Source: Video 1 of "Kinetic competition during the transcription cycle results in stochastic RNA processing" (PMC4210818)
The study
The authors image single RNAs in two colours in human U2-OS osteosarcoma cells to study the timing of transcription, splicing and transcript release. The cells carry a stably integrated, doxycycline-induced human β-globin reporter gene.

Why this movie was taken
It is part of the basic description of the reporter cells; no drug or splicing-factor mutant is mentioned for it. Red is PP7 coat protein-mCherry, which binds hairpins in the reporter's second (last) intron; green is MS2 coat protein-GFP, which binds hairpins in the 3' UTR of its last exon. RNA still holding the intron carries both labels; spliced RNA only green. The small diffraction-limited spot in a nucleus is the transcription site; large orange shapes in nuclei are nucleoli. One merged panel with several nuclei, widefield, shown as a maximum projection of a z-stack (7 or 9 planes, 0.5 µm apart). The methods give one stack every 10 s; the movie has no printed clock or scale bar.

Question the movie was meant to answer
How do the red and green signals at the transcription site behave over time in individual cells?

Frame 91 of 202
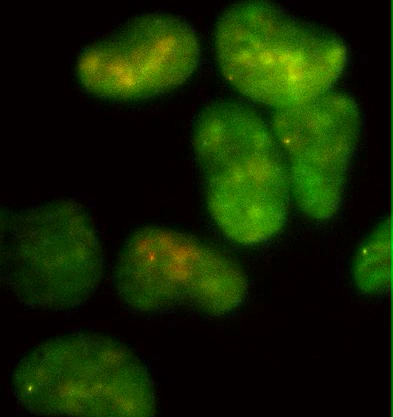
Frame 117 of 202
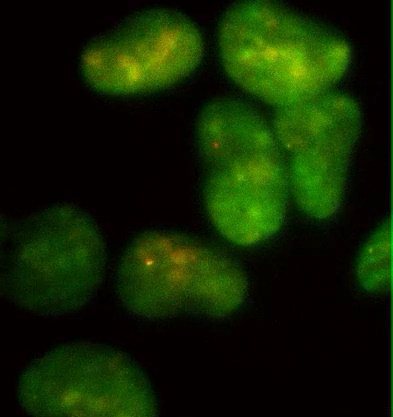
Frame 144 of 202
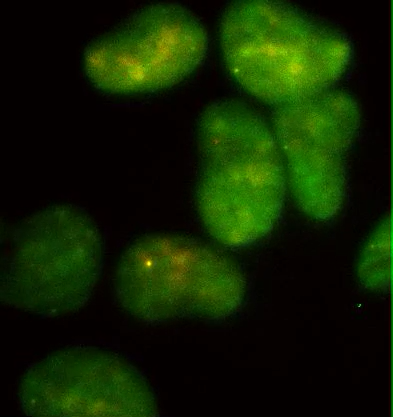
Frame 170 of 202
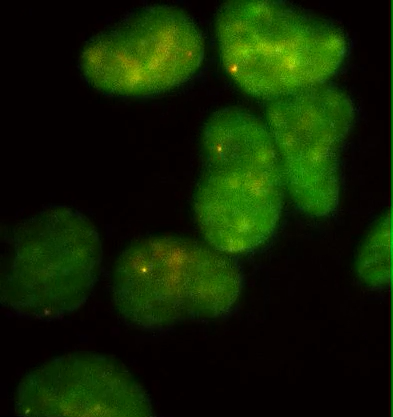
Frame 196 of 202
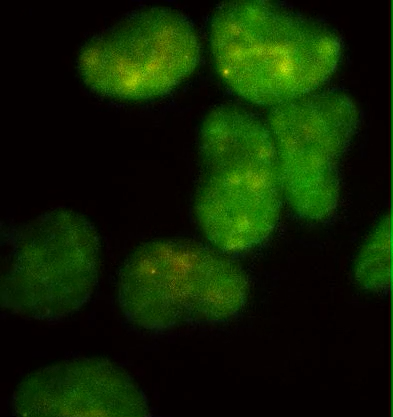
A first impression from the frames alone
Intron-labelled site that lasts for minutes without its expected 3′ UTR signal. Seen: the central gene shows a compact site with PP7-mCherry and almost no MS2-GFP in frames 115-144. It sinks to a trace near 150-156, then brightens with both labels by 167-170. The same gene was clearly dual-labelled or MS2-bearing earlier (frames 35, 58, 81), and the nucleus has abundant free MS2-GFP, so lack of coat protein is an unlikely cause. Known: the 3′ UTR lies downstream of the intron, so a group of advancing polymerases should add MS2. Elsewhere in this movie that takes under a minute. Inference: this could be polymerase paused or terminating between the two cassettes, or excised lariat held at the locus. A steady supply of prematurely terminated transcripts would look the same. The slow decay without MS2 fits a lingering or arrested species better than normal elongation.

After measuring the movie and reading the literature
Gene site showing intron label without tail label
In one of eight cells a reporter gene site carried newly made intron RNA with very little end-of-gene RNA for about 200 seconds; gene copies cut off before the end label could explain this, but that cause was not tested.

Red hairpins sit in the reporter's last intron and green ones downstream in the 3' UTR. At the published speed a polymerase reaches the green cassette about a minute after entering the red one, so a red site should soon turn green.

At one of eight sites, in the central nucleus, it did not. Over frames 114-138, 210 s after removing duplicate frames, red rose to above 100 while green stayed below a third of red. The same site had equal labels at frames 53-60 and strong green again by 167-175. With a stricter ratio of 0.2 the run is 110 s, or 200 s after subtracting the green bleed that video compression creates. No broad green spot is hidden. The later dim interval is less secure: the spot blurs, and red drops at 139-141 only to return at 142.

Weaker runs of 150-170 s appear in three other nuclei, each with a caveat, and none in four, two of them poorly tracked. So the first reader's statement that green elsewhere follows within a minute does not hold throughout. Videos 2 and 5 showed none, with limited power.

The cause is untested. Red rises afresh, which argues against a stored lariat alone. The first reader proposed pausing or termination between the cassettes. The paper offers another source: its integration map ends at the beginning of MS2 on chromosome 8 and inside PP7 on chromosomes 21 and 3, among about 5.5 copies. Such a partial unit, if transcribed, would give red without green. In simulations, intact arrays never gave 200 s runs; one MS2-less copy gave them in 36% (of three copies) or 8% (of six) of cells.

The simulations do not decide, however. Termination of one burst in ten gives 12%, and matches the paper's mean red/green ratio (1.46 against 1.41) better than a truncated copy (1.56-1.97). Long pauses give 8.5% but a poor ratio of 1.92. I favour the truncated copy (45%) because its DNA is documented, over whole-burst termination (25%), pausing (12%) and optical offset (10%).

The printed traces I viewed show no such phase, averages would dilute it, and the multi-copy argument assumes complete copies. What remains new is modest: a red-only phase at a site in the paper's own movie, and a caution about multi-copy reporters. A single-copy line, or RNA FISH with a chromosome 8 flanking probe, would decide.

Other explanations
(a) Whole bursts at an intact copy terminating or being cleaved before MS2, about 25%. For: reproduces run length (12% at 200 s or more) and the mean ratio (1.46). Against: requires a shared fate for minutes; no independent evidence. Random termination of single transcripts (30% each) is disfavoured: 0.1% at 200 s or more.
(b) Polymerase pausing between the cassettes, about 12%. For: a mean pause of 200 s gives 8.5% at 200 s or more; in H green rises as red falls. Against: that model gives a mean ratio of 1.92 and the paper's fit needed no such pause. I cannot say that red vanished without a green pulse, because the drop at 139-141 is partly reversed at 142.
(c) Axial chromatic offset or edge of z range, about 10%. For: broader red, blur at 148-156, no raw stacks; the authors discard traces that reach the end planes. Against: no broad green, stable background.
(d) Lariat alone, about 3%. Against: red rises while green stays low; the paper infers a lariat lifetime likely below 13 s.
(e) Compression hiding green, about 2%: simulated bias is the other way.
(f) Ordinary elongation lag, about 3%: 0% at 200 s or more, up to 1.5% at 100 s with cutoff 0.33.

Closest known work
Nearest: PMC4210818 (the source, opened). Same reporter, rates, pause models, copy map and diffusing red-only particles. Left as new: a red-only phase of about 200 s at a transcription site in its own Video 1, and the suggestion that truncated copies contribute. PMC8162642 (opened by keyword only, no match): two-colour MS2/PP7 reporter in fly embryos inferring initiation, elongation and cleavage; different organism and no intron-only phase found by those words. PMC10997330 and PMC11139901: abstracts seen in search, not opened; slow-moving pre-mRNA near genes, and DBR1 lariat turnover.

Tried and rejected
Compression hiding green (simulated); broad defocused green; background loss; ordinary lag; random single-transcript termination. Withdrawn after re-measurement: H as a 260 s repeat (now 160 s uncorrected, 180 s corrected), and the argument that red vanished without a green pulse. Weak measurements: A and F tracks partly sat on nucleolar background; E has little MS2-GFP; B has a colour offset; Video 2 photometry depends on the overlay marker and failed in 134 frames. Bursting rates in the simulations are assumptions.

